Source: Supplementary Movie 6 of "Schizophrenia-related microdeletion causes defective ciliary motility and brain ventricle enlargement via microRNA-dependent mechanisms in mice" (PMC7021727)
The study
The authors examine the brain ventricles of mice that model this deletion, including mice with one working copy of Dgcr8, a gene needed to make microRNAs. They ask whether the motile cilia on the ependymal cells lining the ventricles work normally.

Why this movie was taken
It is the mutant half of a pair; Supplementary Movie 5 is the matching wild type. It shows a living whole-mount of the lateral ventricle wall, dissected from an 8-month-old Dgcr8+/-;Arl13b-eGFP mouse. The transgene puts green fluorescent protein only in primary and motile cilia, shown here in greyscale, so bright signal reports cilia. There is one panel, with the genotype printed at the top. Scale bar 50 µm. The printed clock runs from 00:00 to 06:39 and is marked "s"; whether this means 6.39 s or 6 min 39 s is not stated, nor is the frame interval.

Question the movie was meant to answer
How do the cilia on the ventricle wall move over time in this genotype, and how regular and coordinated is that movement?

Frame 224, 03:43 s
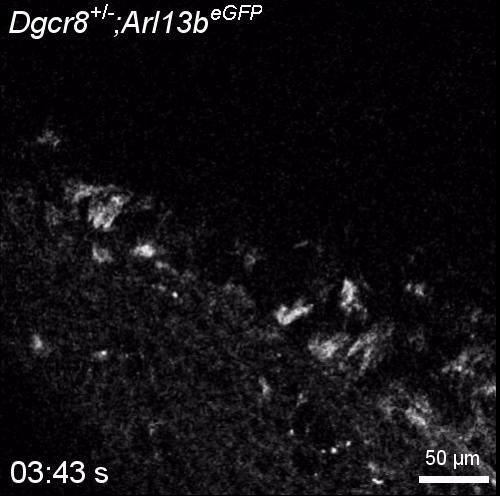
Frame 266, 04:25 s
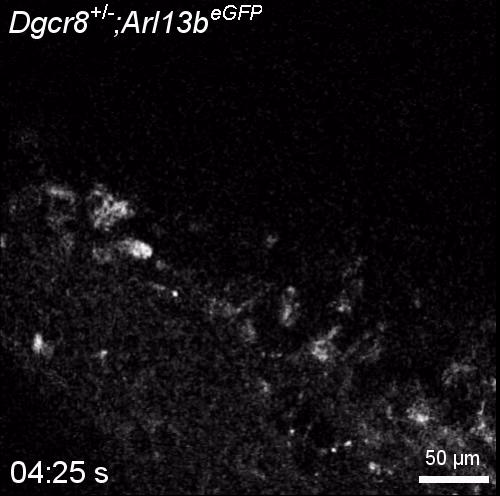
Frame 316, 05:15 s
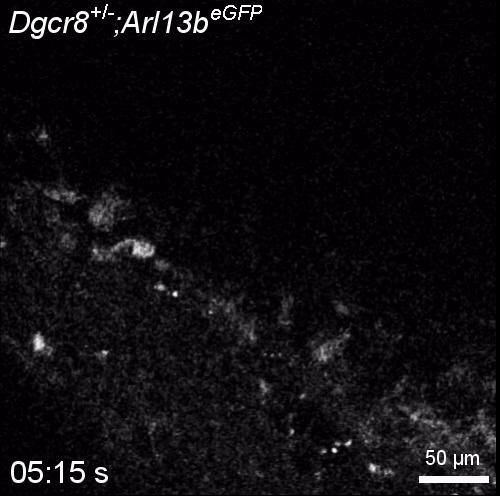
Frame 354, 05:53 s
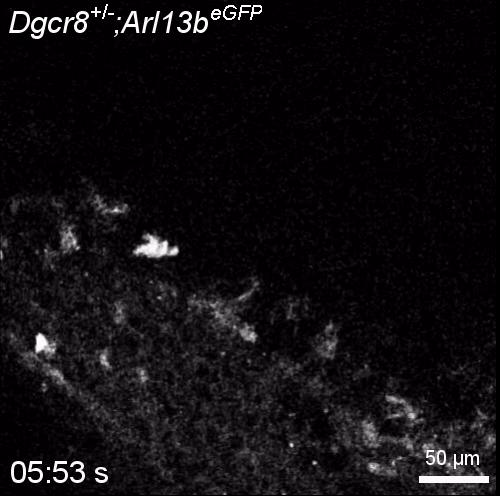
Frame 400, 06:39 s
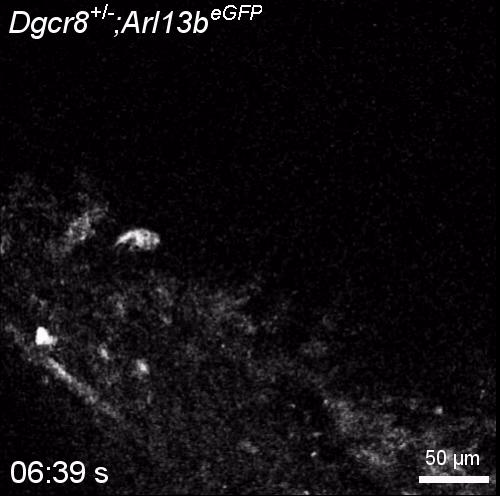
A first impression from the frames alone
One tuft repeats the same slow series of poses while its apparent cycle shortens. Seen: the cilia arch over toward the tissue, draw in, stand as an upright fan, lean and lie low on the other side. The arch returns at about 04:07, 05:13, 06:01 and 06:39, at intervals of about 66, 46 and 38 counts. Shape changes in small steps from view to view, and neighbours cycle several times faster. Inference: either this cell beats far more slowly than its neighbours and is speeding up, or a fast, very regular beat lies close to a multiple of the imaging rate. In the second case a tiny frequency drift would be magnified, which would make the tuft a sensitive readout of beat stability.

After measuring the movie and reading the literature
A slow cilia tuft is probably a filming illusion
One tuft of brain-lining cilia seems to beat in slow motion and speed up, but most likely it beats fast, at nearly one beat per picture, so the movie shows a slow and probably backward illusion; the movie's frame rate, which would prove it, was not found in the paper.

The test that would settle this finding, filming at a known or changed frame rate, cannot be run, and the numerical tests of beat direction were inconclusive. What follows is a probable reading of one tuft over three cycles.

Cilia on the brain's ependymal lining usually beat tens of times a second: a straight power stroke, then a bent recovery with the tip trailing. In this mutant movie one bright tuft seems to move in slow motion. The pixels confirm it. The file holds 200 distinct images, each written twice. Neighbouring images of the tuft correlate 0.93, and early poses return a cycle later at 0.94-0.96. Mid-sweep crossings are 64, 50 and 38 counts apart, near the reader's values. The speed-up is less secure: another marker gives 58, 58 and 38, and the focal plane changes meanwhile.

The order of poses argues against a truly slow stroke. In Movie 7, an in vivo recording by a method sampling at 90-120 Hz, one cilium in three of three beats sweeps straight, lies down, arches with its tip trailing, hooks and straightens. The slow tuft shows the hook before the arch, then lies down and rises straight: Movie 7 in reverse. That is clear in two of four transits, partial in one and unresolved in one. A fast beat just slower than the imaging rate would do this. But tip-versus-base timing supported it only in the first cycle, and a second timing test was inconclusive and failed its control. I put aliasing at about 85% and the backward version at about 65%.

The surroundings fit undersampling. Apparent rates fill the available range and drift. One neighbour's ten-image cycle tracks a folded harmonic in 17 of 20 windows, which shows undersampling in that neighbour, not in the tuft itself. The wild-type Movie 5 also shows rates near the sampling limit, rising in three of four boxes, so this is not seen only in the mutant.

If the backward reading holds, the apparent acceleration is a real slowing of about 1.6% (inference). Cause and absolute rate are untested.

The source paper uses Movies 5-6 to illustrate asynchronous beating and measures frequency by faster methods. I found no rate for these movies and no mention of the slow tuft. That undersampling makes ependymal cilia look slow is published (PMC9178357); only this example is left as new. Aliasing, the reader's second inference, is favoured over slow beating, the first. The practical lesson is caution in judging speed or coordination from these two movies by eye. Filming at 200 frames per second or more would decide.

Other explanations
Truly slow forward beat that speeds up (about 10%). For: smooth poses; the paper's distribution reaches a few Hz; the numerical direction tests do not exclude it. Against: visual pose order in 2-3 of 4 transits.
Aliased beat just above a multiple, played forward (about 20%, included in the 85%). For: fits the same frequencies. Against: pose order.
Truly abnormal beat with tip-to-base bending in a mutant tuft (about 2%). Not excluded without the frame rate.
Focus or tissue movement producing the poses (about 2%). Against: drift <1 px per step, poses recur before the focal change. For the speed-up alone, the focal change is a serious rival (about 30%): different cilia may enter the plane.

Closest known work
PMC9178357 (opened by passages), nearest: mouse ependymal and airway cilia at >600 fps down-sampled to 30-300 fps; 30 and 60 fps give falsely low ependymal CBF and at least 150 fps is advised. Same: undersampled ependymal cilia look slow. Left as new: only the example of one near-stationary, probably backward tuft with drifting apparent rate.
PMC3555703 (opened): rat ependymal cilia 27.7 Hz at 30 C, 36.4 Hz at 37 C at 400 fps; a 25 frames/s device misses cycles.
PMC5651853 (opened): neighbouring ventricular tufts in three rate classes, slowest <30 Hz.
PMC7720908 (opened): aliasing in microscopy of the beating heart; general principle.
PMC7021727: source, opened.

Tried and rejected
Duplicate images: real, but do not create the cycle. Lateral drift: negligible. Ring-angle lag: recovers direction in synthetic beats when the lag is large, weak when small; mixed on the tuft. Upper/lower crossing-time test: inconclusive and failed its Movie 7 control. Automated arch score on Movie 7: failed because the cilium joins background at the frame edge, so that comparison is visual only. Additive-versus-multiplicative frequency shift: not decisive. WT low-frequency spectra: dominated by focus drift.

